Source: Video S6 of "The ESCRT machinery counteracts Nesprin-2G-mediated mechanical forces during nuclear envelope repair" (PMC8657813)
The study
The authors use live imaging of human cells to study how the nuclear envelope is repaired after it ruptures in interphase. They focus on BROX, a Bro1 domain protein that binds ESCRT-III, and Nesprin-2G, a part of the LINC complex that links the cytoskeleton to the nucleus.

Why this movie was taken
To compare ruptures in cells given different siRNAs. HT1080 cells stably express mCherry-NLS (shown in grey), a nuclear reporter: signal in the cytoplasm indicates a rupture, and return to the nucleus indicates repair. Clips appear to run one after another, with black title cards. The first card reads siCTRL and the last clip is labelled siBROX + siNesprin-2; siBROX alone and siNesprin-2 alone are probably between them, as in the figure (not confirmed). By the methods for unconstrained cells, low-dose reversine was added 16 h before imaging to make ruptures more frequent, and spinning disk confocal images were taken every 5 min. No clock is visible in the frames seen. Scale bar 10 µm (last clip).

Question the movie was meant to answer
How does the mCherry-NLS signal in nucleus and cytoplasm change over time around a rupture, and does this differ between siRNA treatments?

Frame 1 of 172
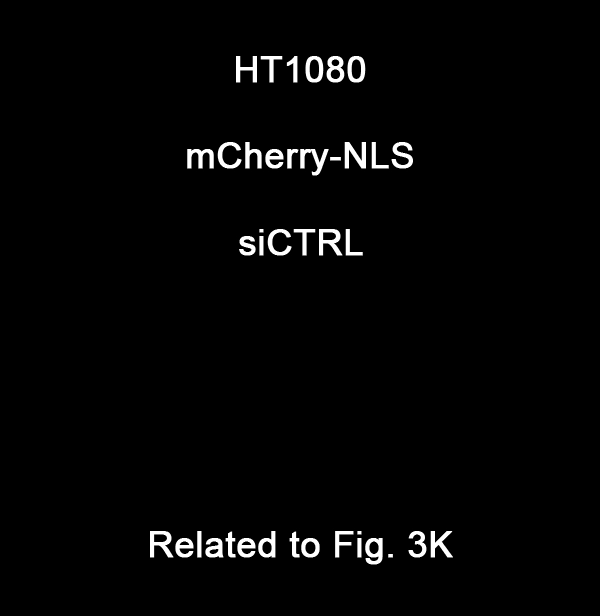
An HT1080 cell, a human fibrosarcoma line, keeps mCherry-NLS inside its nucleus because importins carry the reporter in through nuclear pores faster than it can leak out, and this works only while the two membranes of the nuclear envelope are sealed. If the envelope tears in interphase, the reporter should spill into the cytoplasm within one 5-min interval. Once the hole is closed, import should gather it back over a longer period, so the return reports both resealing and the import that follows.

In other work, BAF binds the exposed chromatin and recruits LEM-domain proteins and new membrane, while ESCRT-III helps close the gap. The LINC complex, including Nesprin-2G, couples actin to the nucleus, and pull from actin could strain a wound. BROX binds ESCRT-III, so it might link repair to that mechanical load; the siRNAs probe this possibility. Low-dose reversine, an Mps1 inhibitor, causes chromosome missegregation, which probably yields misshapen nuclei that rupture more often.

No cell is in view yet: the opening card only announces siCTRL, the condition in which BROX and Nesprin-2 should both be present. This clip will set the reference for how fast an intact repair system restores the nuclear signal.

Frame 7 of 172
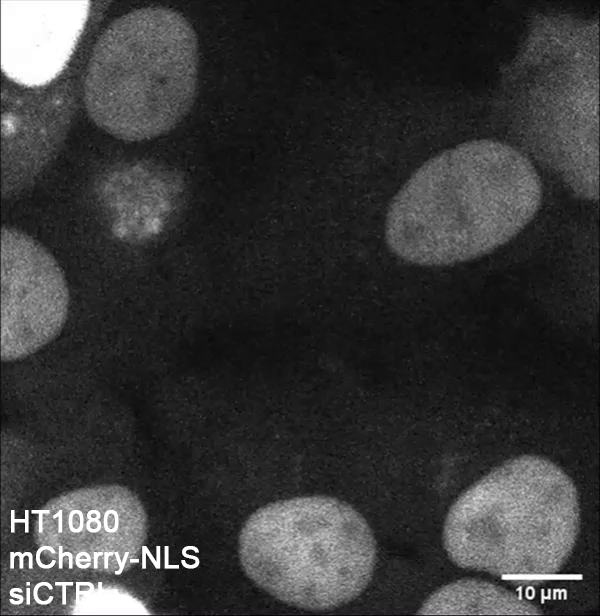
Most control nuclei are holding mCherry-NLS against a steep gradient, so their envelopes are sealed and import is outpacing leak: in most cells the reporter fills a smooth, oval nucleus and the surrounding cytoplasm is nearly dark. Darker patches within several nuclei are probably nucleoli, where the reporter is less concentrated.

Two cells show reporter outside a clear nucleus, but neither can be called a rupture from one time point. The cell at the upper right edge has diffuse signal through a broad area, which would fit a rupture already under way, but also mitosis or a cell only partly in view. Near the very bright nucleus at the upper left, cytoplasmic signal may simply reflect high expression. The small, lumpy body below its neighbouring nucleus may be an abnormal or dying nucleus, or one partly out of focus.

This is the pre-rupture baseline for the intact nuclei; any loss of their contrast would signal a breach.

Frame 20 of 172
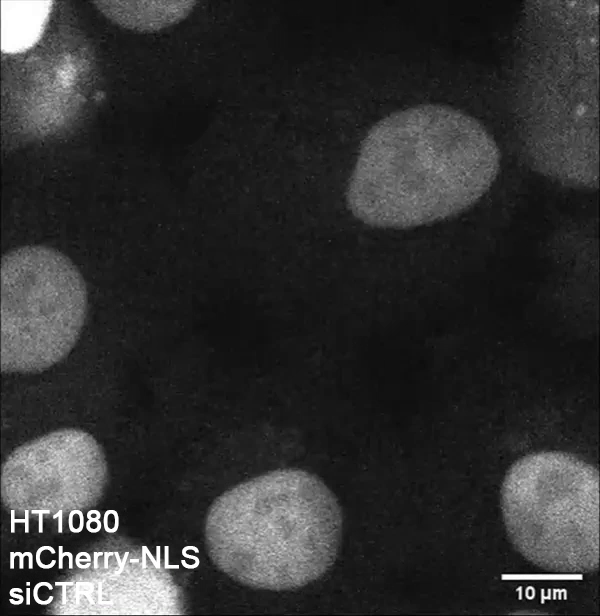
The brightest cell, at the lower left edge, has lost the barrier between nucleus and cytoplasm, probably because it has entered mitosis. Its mCherry-NLS is packed into a compact, saturated nucleus through frame 14; at frame 15 the reporter fills a wide, dimmer area with no nucleus left, so the whole gradient collapsed within one interval. From frames 17 to 20 the reporter-filled cell draws in toward a rounder, more compact body. Rounding after complete release is what mitotic envelope breakdown would produce, whereas a ruptured interphase cell would be expected to stay spread and show its nucleus again. The cell is cut off by the frame edge, so division is not proved.

The other control nuclei shift and change outline slightly but keep their reporter, so moderate reshaping has not breached them. The upper right cell stays diffuse with no nucleus in view. The lumpy body moves into the neighbouring cytoplasm's bright puncta, making a normal nucleus unlikely; it may be cell debris or a cluster of lysosomes holding acid-stable mCherry.

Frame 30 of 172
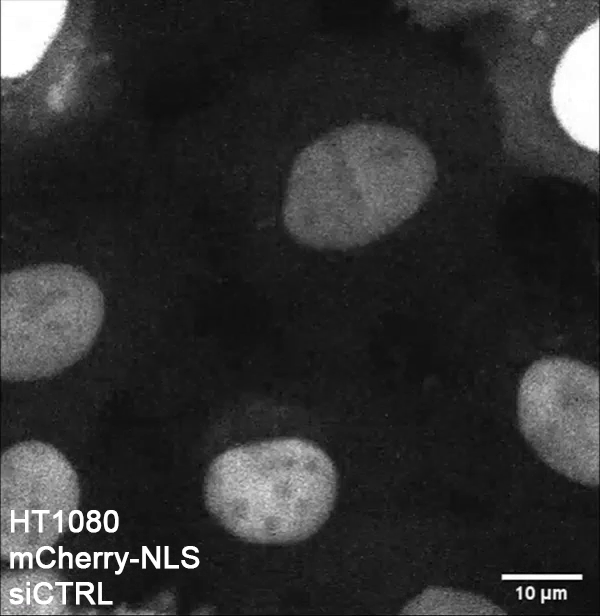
The nucleus in the upper centre ruptures and then recovers, giving the control reference. It holds its reporter through frame 22, but by frame 23 mCherry-NLS is spread almost evenly through a broad cytoplasm, so a breach let it equilibrate within one interval. A dim nucleus is back by frame 24, half of the lost contrast has returned by about frame 26, and by frame 30 the nucleus nears its earlier brightness while the cytoplasm darkens again. The return of one similarly shaped nucleus, without rounding or division, argues for interphase rupture rather than mitosis.

The hole was probably mostly closed by frame 24, since import was already outpacing leak; the slower refilling then reflects nuclear pore transport. If each movie frame is one 5-min image, half recovery took 15-20 min and most of it about 35 min. ESCRT-III and BROX are not visible here, so their action is inferred.

The upper right cell brings a very bright nucleus into view, so its diffuse signal was the cytoplasm of a high expresser. At the lower left edge, the cell that rounded shows two separate bright bodies around frames 24-26, which fits division, though most of it lies out of view.

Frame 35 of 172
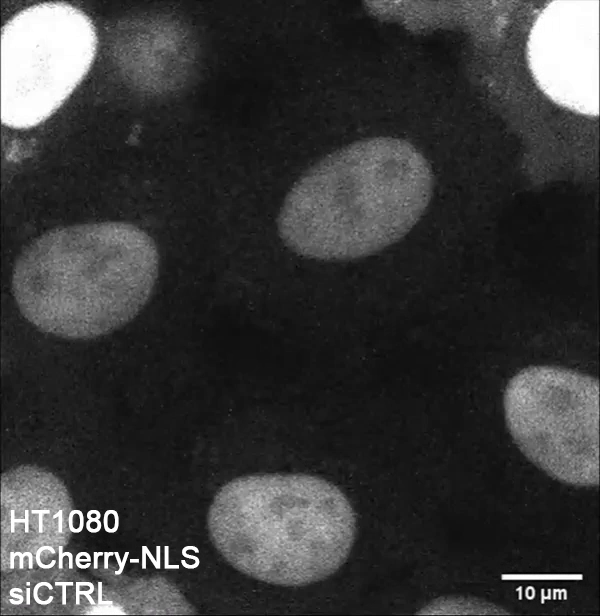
The repaired nucleus in the upper centre stays sealed. It keeps its mCherry-NLS through frame 35, its cytoplasm remains dark, and its nucleoli-like patches stand out more clearly as import finishes restoring the contrast. The closure is therefore stable for at least this interval, with no second breach, although cytoskeletal forces are probably still acting on the nucleus.

The other control nuclei move without leaking. The left one glides fully into view, and the lower one becomes broader and slightly dimmer while its cytoplasm stays dark, which suggests flattening or a focus change rather than reporter loss.

At the lower left edge, a saturated compact body shows within diffuse cytoplasm at frames 31 and 35. It is probably a daughter nucleus gathering reporter after the likely mitosis there, although it is too close to the edge to follow continuously. The hazy round body beside the upper left nucleus is new and may be a micronucleus, a bleb or an out-of-focus neighbour.

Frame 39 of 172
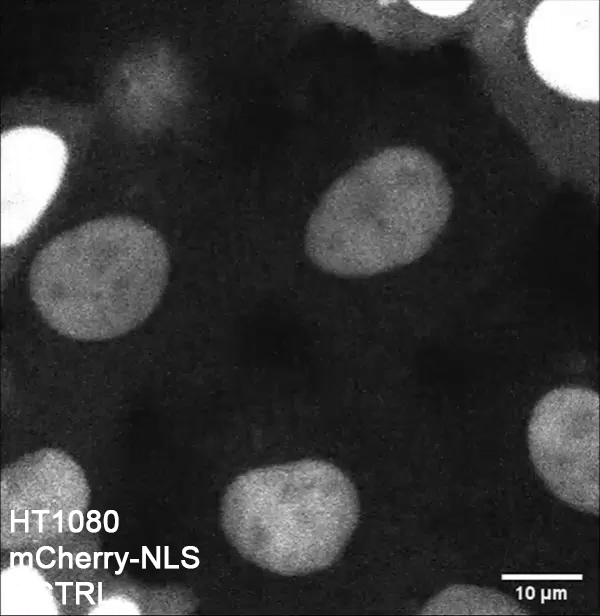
The control envelopes stay sealed through this interval, even in cells that are migrating. The repaired upper-centre nucleus turns and shifts but keeps mCherry-NLS above a dark cytoplasm, so its closure has now survived further movement. The very bright upper left nucleus travels about 15 µm and comes to lie beside the left nucleus, with no burst of reporter from either. Nucleus and cytoskeleton probably move together through LINC complexes, but that force is not measured here. Nucleolus-like patches fade in the lower nucleus without cytoplasmic gain, which fits a focus change rather than leakage.

Two saturated bodies now lie side by side at the lower left edge, where the bright cell released its reporter and rounded. They are probably its daughter nuclei, which supports mitosis there; a binucleate cell or a newly arrived neighbour remains possible.

The hazy round body stays behind as the bright nucleus leaves, so it is not that nucleus's bleb and is probably an out-of-focus neighbour.

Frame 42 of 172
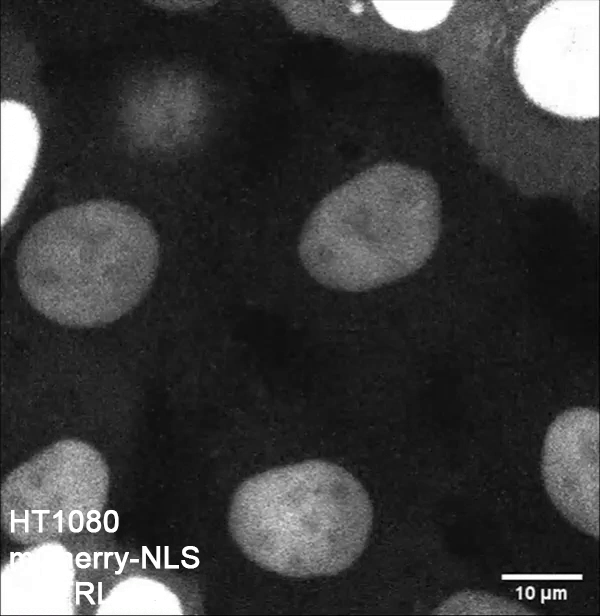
No envelope visibly ruptures in this interval, and the repaired upper-centre nucleus remains sealed about 90 min after its reporter began returning, if each frame is 5 min. It becomes slightly more angular by frame 42 while its cytoplasm stays dark, so the resealed envelope tolerates a modest change of shape.

At the lower left, the two saturated nuclei come further into view side by side, each smooth-edged and the right one only about 10 µm across, against roughly 17 µm for its neighbours. A matched pair of small nuclei fits daughters importing reporter and expanding after mitosis, which strengthens that reading of the earlier release and rounding, although the division itself was mostly out of view.

The high expresser at the upper right advances its cytoplasmic edge toward the repaired cell while its nucleus stays saturated. This looks like spreading or migration rather than a new leak, but saturation could hide a small loss.

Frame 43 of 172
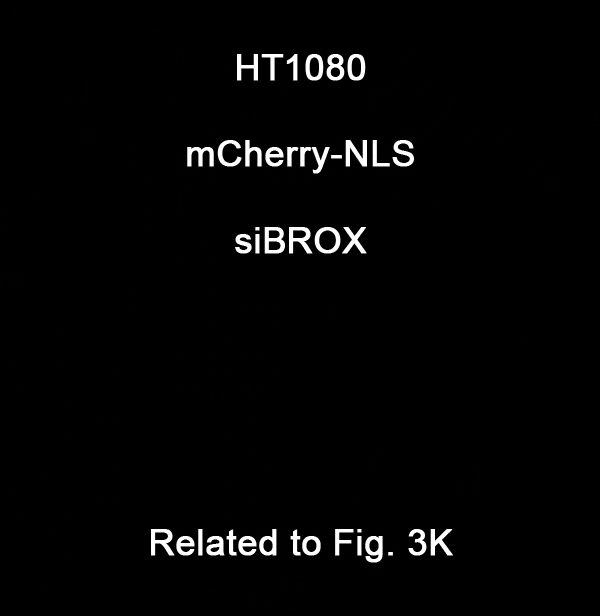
The control clip ends with one clear rupture and repair, in the upper-centre nucleus, and its repaired envelope stayed sealed to the last frame. No cell is in view now: the card confirms that the next HT1080 cells received siBROX, though it does not show how much BROX remains.

BROX has a Bro1 domain that binds CHMP4-type ESCRT-III subunits and a C-terminal farnesylation site that could hold it on membranes [PMC3230590]. It could therefore help ESCRT-III close the hole, or act beside it, perhaps by relieving LINC-borne pull on the wound.

If either role matters, depleted nuclei should still spill mCherry-NLS quickly but begin regaining it later than the control's one or two frames, or recover and leak again. Prompt onset with slow refilling would instead suggest weak import or a small residual leak. More frequent ruptures would point to a weaker envelope rather than poor repair. Because mitosis also releases the reporter, a leak counts as rupture only if the cell stays spread and one nucleus returns. One cell per condition can only illustrate such differences.

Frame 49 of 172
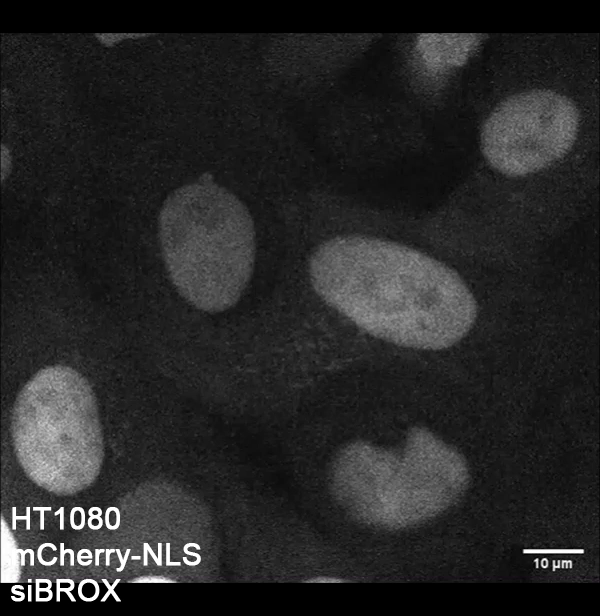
In the siBROX cells, the envelopes of most in-view nuclei are sealed at this point and import is working: mCherry-NLS fills them above a darker cytoplasm. Losing BROX, to whatever extent the siRNA achieved, therefore has not abolished the resting barrier in these cells. This sets the baseline for the clip, and no rupture can be scored from one time point.

Two nuclei have shapes that could matter. The left-central nucleus carries a bud about 2 µm across at its upper pole, with reporter inside. In other work, such blebs often form where the lamina is thin and are common rupture sites, though a micronucleus touching the nucleus would look similar. The lower right nucleus is deeply notched, probably from missegregation under reversine or cytoskeletal indentation, yet it still retains reporter.

The dim, round, soft-edged body at the lower left may be an out-of-focus nucleus, a low expresser or one that has leaked; only later return or loss of reporter could separate these.

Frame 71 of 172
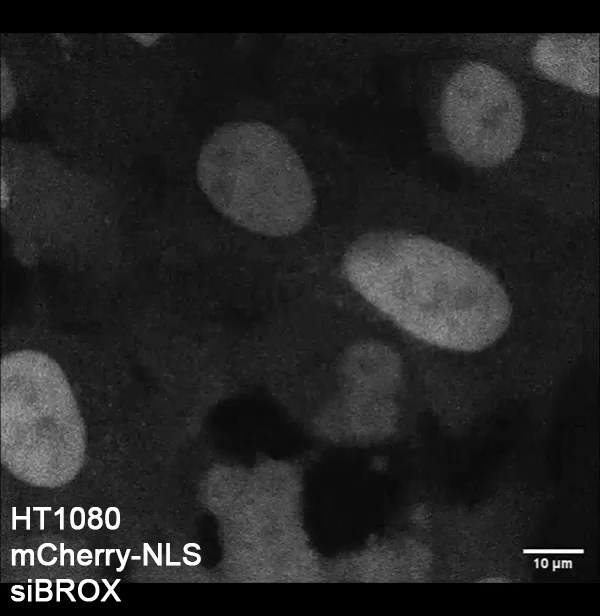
The budded siBROX nucleus ruptures and recovers. It holds mCherry-NLS and its bud through frame 61, but at frame 62 it has lost about two thirds of its excess over the cytoplasm, which brightens around it. The leak is partial, since the nuclear outline never vanishes. Refilling is clear by frame 64, half done by about frame 65 and nearly complete by frame 68, about 30 min after the first leaked view (at 5 min per frame). One nucleus returning in a spread cell argues against mitosis. The control needed about 35 min, so this example shows no clear delay; a smaller hole or residual BROX could explain that. The bud is not seen after the leak, so it may have been the weak site.

The notched cell divides instead. Its nucleus releases reporter at frame 53, the cell draws in, and at frame 61 two separate bodies lie where there was one. They spread, and each regains a nucleus by frames 66-67, one lobed and one with a small satellite, probably a micronucleus after reversine missegregation. This slow return therefore reports nuclear assembly after mitosis, not repair.

The brighter cell below releases its reporter at frame 60, rounds, and is pinched almost in two by frame 68, probably a second mitosis.

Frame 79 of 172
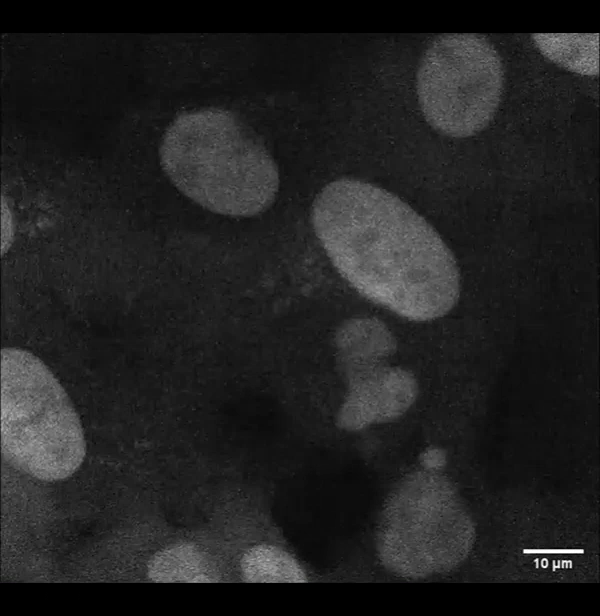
The repaired siBROX nucleus, which lost its bud, stays sealed: it keeps mCherry-NLS at its pre-rupture level above a dark cytoplasm through frame 79, about 85 min after its leak (at 5 min per frame). Its closure is therefore stable here despite siBROX, although how much BROX remains is unknown.

The daughters of the notched cell go on building their nuclei. Both gather reporter as their cytoplasm darkens, so their new envelopes hold a gradient. One nucleus narrows into lobes joined at a waist. Its sister comes fully into view with a satellite about 4 µm across that also holds reporter. Such lobing and a probable micronucleus fit chromosome missegregation under reversine, though cytoskeletal indentation could add to the lobing.

In the bright cell below, a faint round nucleus appears by frame 75, and two bright nuclei lie at the bottom edge by frame 79. A pair re-forming after the cell had rounded supports mitosis there as well. The other nuclei in view stay sealed, so no further interphase rupture is evident.

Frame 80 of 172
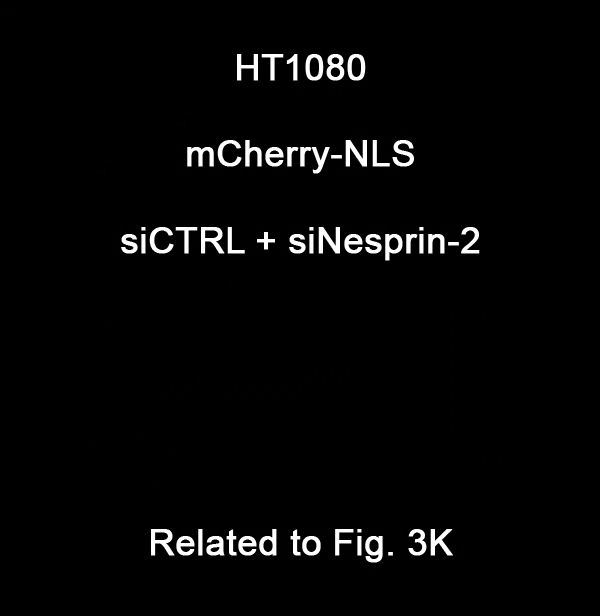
The siBROX clip ends with one rupture repaired, in the budded nucleus, and no clear delay against the control: about 30 min to refill against about 35 min. That does not show that BROX is dispensable, because the leak was partial, the knockdown is unmeasured, and each condition has one repaired nucleus. The other releases in this field were one clear mitosis and one probable mitosis, and cannot be scored as repair.

No cell is in view now. The card confirms that the next HT1080 cells received siCTRL + siNesprin-2, so BROX should be present; the added control siRNA probably matches the total siRNA dose of the double knockdown. Losing Nesprin-2 should weaken actin's grip on the nucleus, although Nesprin-1 and other LINC proteins may still carry load.

If BROX normally relieves Nesprin-2-borne pull on the wound, these nuclei should regain mCherry-NLS about as promptly as the control, or sooner. Slow return would instead suggest that Nesprin-2 itself supports repair. Fewer ruptures would point to less strain on the envelope, not better closure. The double knockdown is the planned test of whether removing that pull rescues BROX loss, but it needs a visible BROX defect to rescue.

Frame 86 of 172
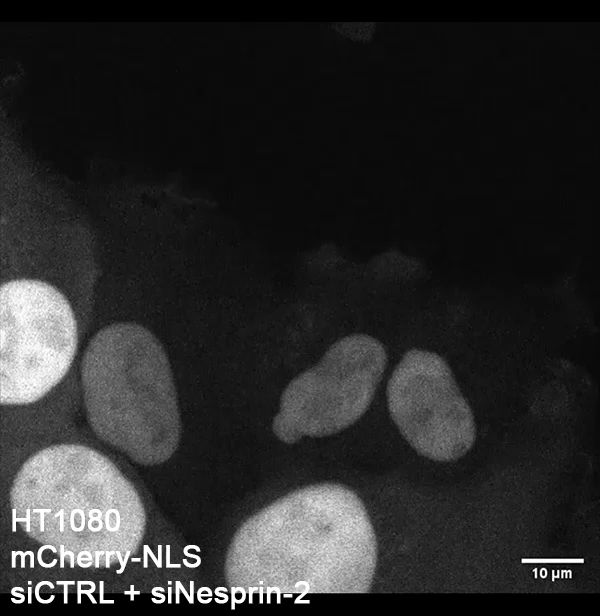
With Nesprin-2 targeted and BROX presumably present, these HT1080 envelopes are sealed at this point. All six well-visible nuclei hold mCherry-NLS above their cytoplasm, so whatever depletion was achieved has not abolished import or the resting barrier. This is the clip's baseline, and no rupture can be scored from one time point.

The faint cytoplasmic signal around the brightest nucleus, at the left edge, probably reflects high expression, since its nucleus remains far brighter. The three dimmer nuclei are probably low expressers: the cytoplasm around them is nearly dark, which argues against a recent leak.

The central nucleus is the one to watch. It is pinched along its length and carries a bud about 4 µm across at its lower left tip, still filled with reporter. The bud may be a lamina-poor bleb or an attached micronucleus from reversine missegregation. Such a shape shows that lowering Nesprin-2 does not by itself make every nucleus smooth; other LINC proteins, or missegregation alone, could account for it.

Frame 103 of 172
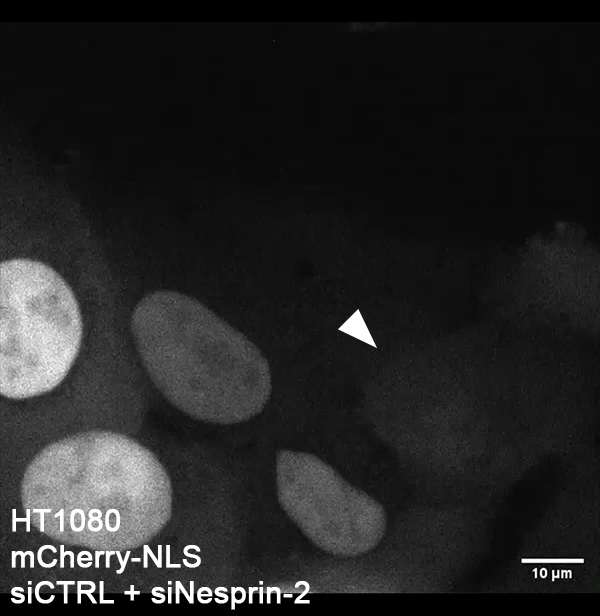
Lowering Nesprin-2 has not prevented rupture, but the first breach here starts to repair promptly. The budded central nucleus holds mCherry-NLS at frame 86 and has spread it through the cytoplasm at frame 87. A faint nuclear outline is back by frame 88, half of the lost contrast by about frame 92, and most of it by frames 95-97. At 5 min per frame, import resumed within 5-10 min, while half recovery took about 25 min, somewhat longer than the control's 15-20 min. One nucleus returning in an unrounded cell argues against mitosis. Its bud is no longer seen after the leak, so the bud may have been the weak site, though the hole itself is not visible.

The nucleus then migrates and bends while holding its reporter. Its right-hand neighbour dims slightly and pushes out a small knob at frame 102, and by frame 103 its reporter lies through a broad, dim cytoplasm, probably a second rupture; return as one nucleus would exclude mitosis. The knob comes before the full leak, so it may be the herniation that failed. Early return with BROX presumably present suggests full Nesprin-2 is not essential for closure.

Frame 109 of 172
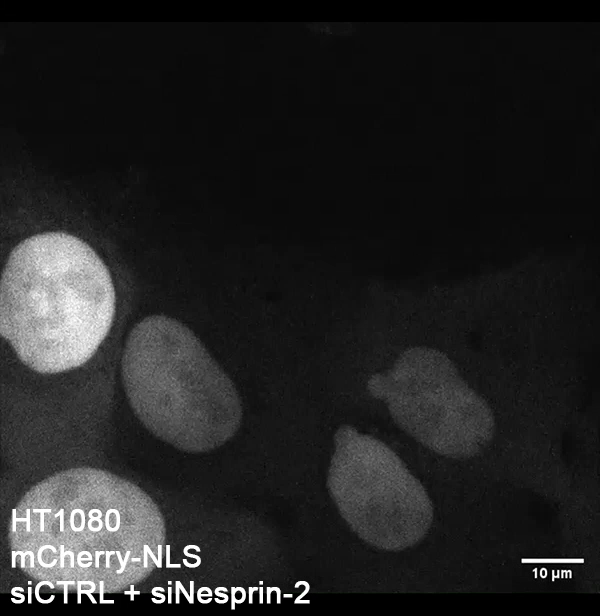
The right-hand nucleus repairs, confirming that its leak was an interphase rupture. Its mCherry-NLS is nearly even with the cytoplasm at frame 103, a faint nucleus emerges by frames 104-105, and it brightens steadily to frame 109 as the cytoplasm darkens. One nucleus returns in a spread cell, which argues strongly against mitosis. Net import was visible within about 10 min of the first leaked view (assuming 5 min per frame), so the hole was probably closing early. Refilling is slower: only about half the lost contrast is back after 30 min, so a small residual leak or weak import is possible. Nesprin-2 depletion thus permits early resealing without speeding the return in this cell.

As it refills, the knob that appeared just before the leak fills again and reaches about 3-4 µm, consistent with a herniation at or near the breach. The nucleus just below is the one that ruptured first in this clip. It stays full but grows a small nub at its upper tip, so a repaired envelope still deforms despite Nesprin-2 knockdown.

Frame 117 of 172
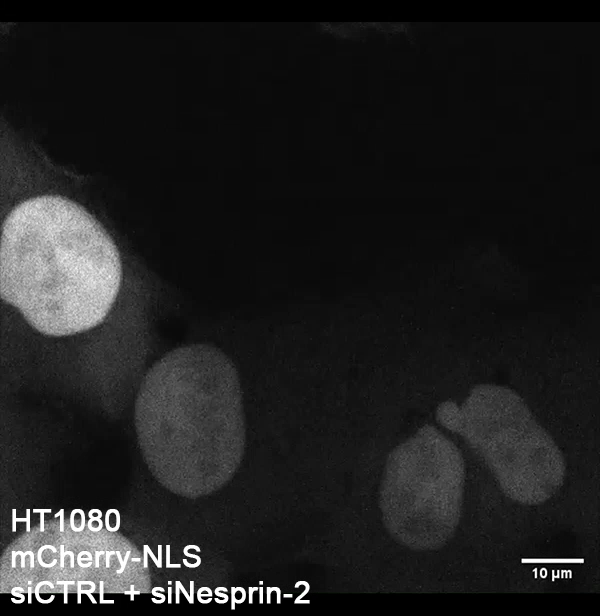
Both nuclei on the right rupture within the same 5-min interval, each for the second time, and both begin to reseal promptly with Nesprin-2 targeted. They hold mCherry-NLS at frame 109, but by frame 110 the reporter is spread through dim, broad cytoplasm. Nearby nuclei stay sharp, so focus loss is unlikely. The knobbed nucleus is visible again by frame 111. The lower one is only faint at frame 112, and at frame 117 it is still dimmer than before. Net import thus resumed within about 10-15 min in both, supporting closure without full Nesprin-2.

A thin dark border separates the two leaked cytoplasms at frames 110-111, and each nucleus had earlier leaked alone, so they are probably neighbouring cells. The coincidence suggests a shared trigger, perhaps mutual compression or a contraction, but chance is possible. Two repeat breaches show that residual strain can still break a repaired envelope.

The knob ends as a round, reporter-filled bud about 4 µm across on a narrow neck, perhaps a persisting weak point. The lower nucleus's nub was also present before its leak, though the hole's position is unseen in either.

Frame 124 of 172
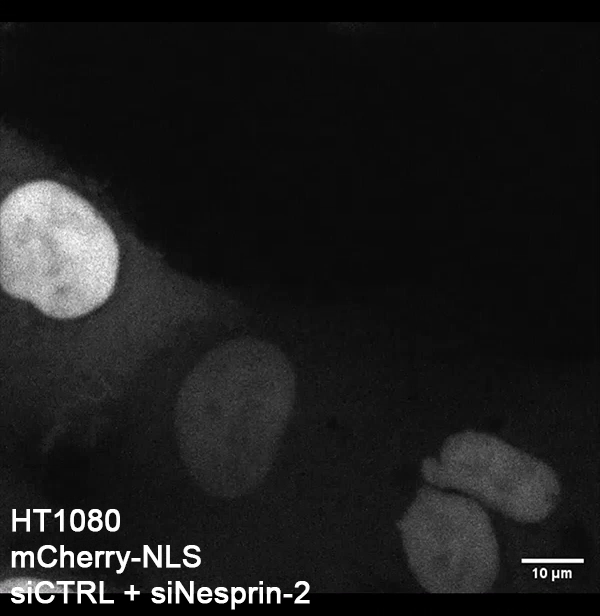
The oval nucleus to the left of the repaired pair now ruptures and quickly starts to recover. It holds mCherry-NLS through frame 122, but at frame 123 only a faint outline remains, and by frame 124 the nucleus is distinct again though dimmer than before. Nearby nuclei stay sharp, so a focus dip is unlikely, and one nucleus of the same size and shape argues against mitosis. Net import thus resumed within about 10 min of the last intact view (at 5 min per frame), so any hole was probably closed or nearly so by then, again with Nesprin-2 targeted. A small point at its lower pole precedes the leak, perhaps a local herniation where the envelope failed, though the hole is unseen.

The right-hand pair stay sealed as they shift and press together. The lower one finishes refilling to about its neighbour's brightness, grows a pointed corner without leaking, and the upper one keeps its bud.

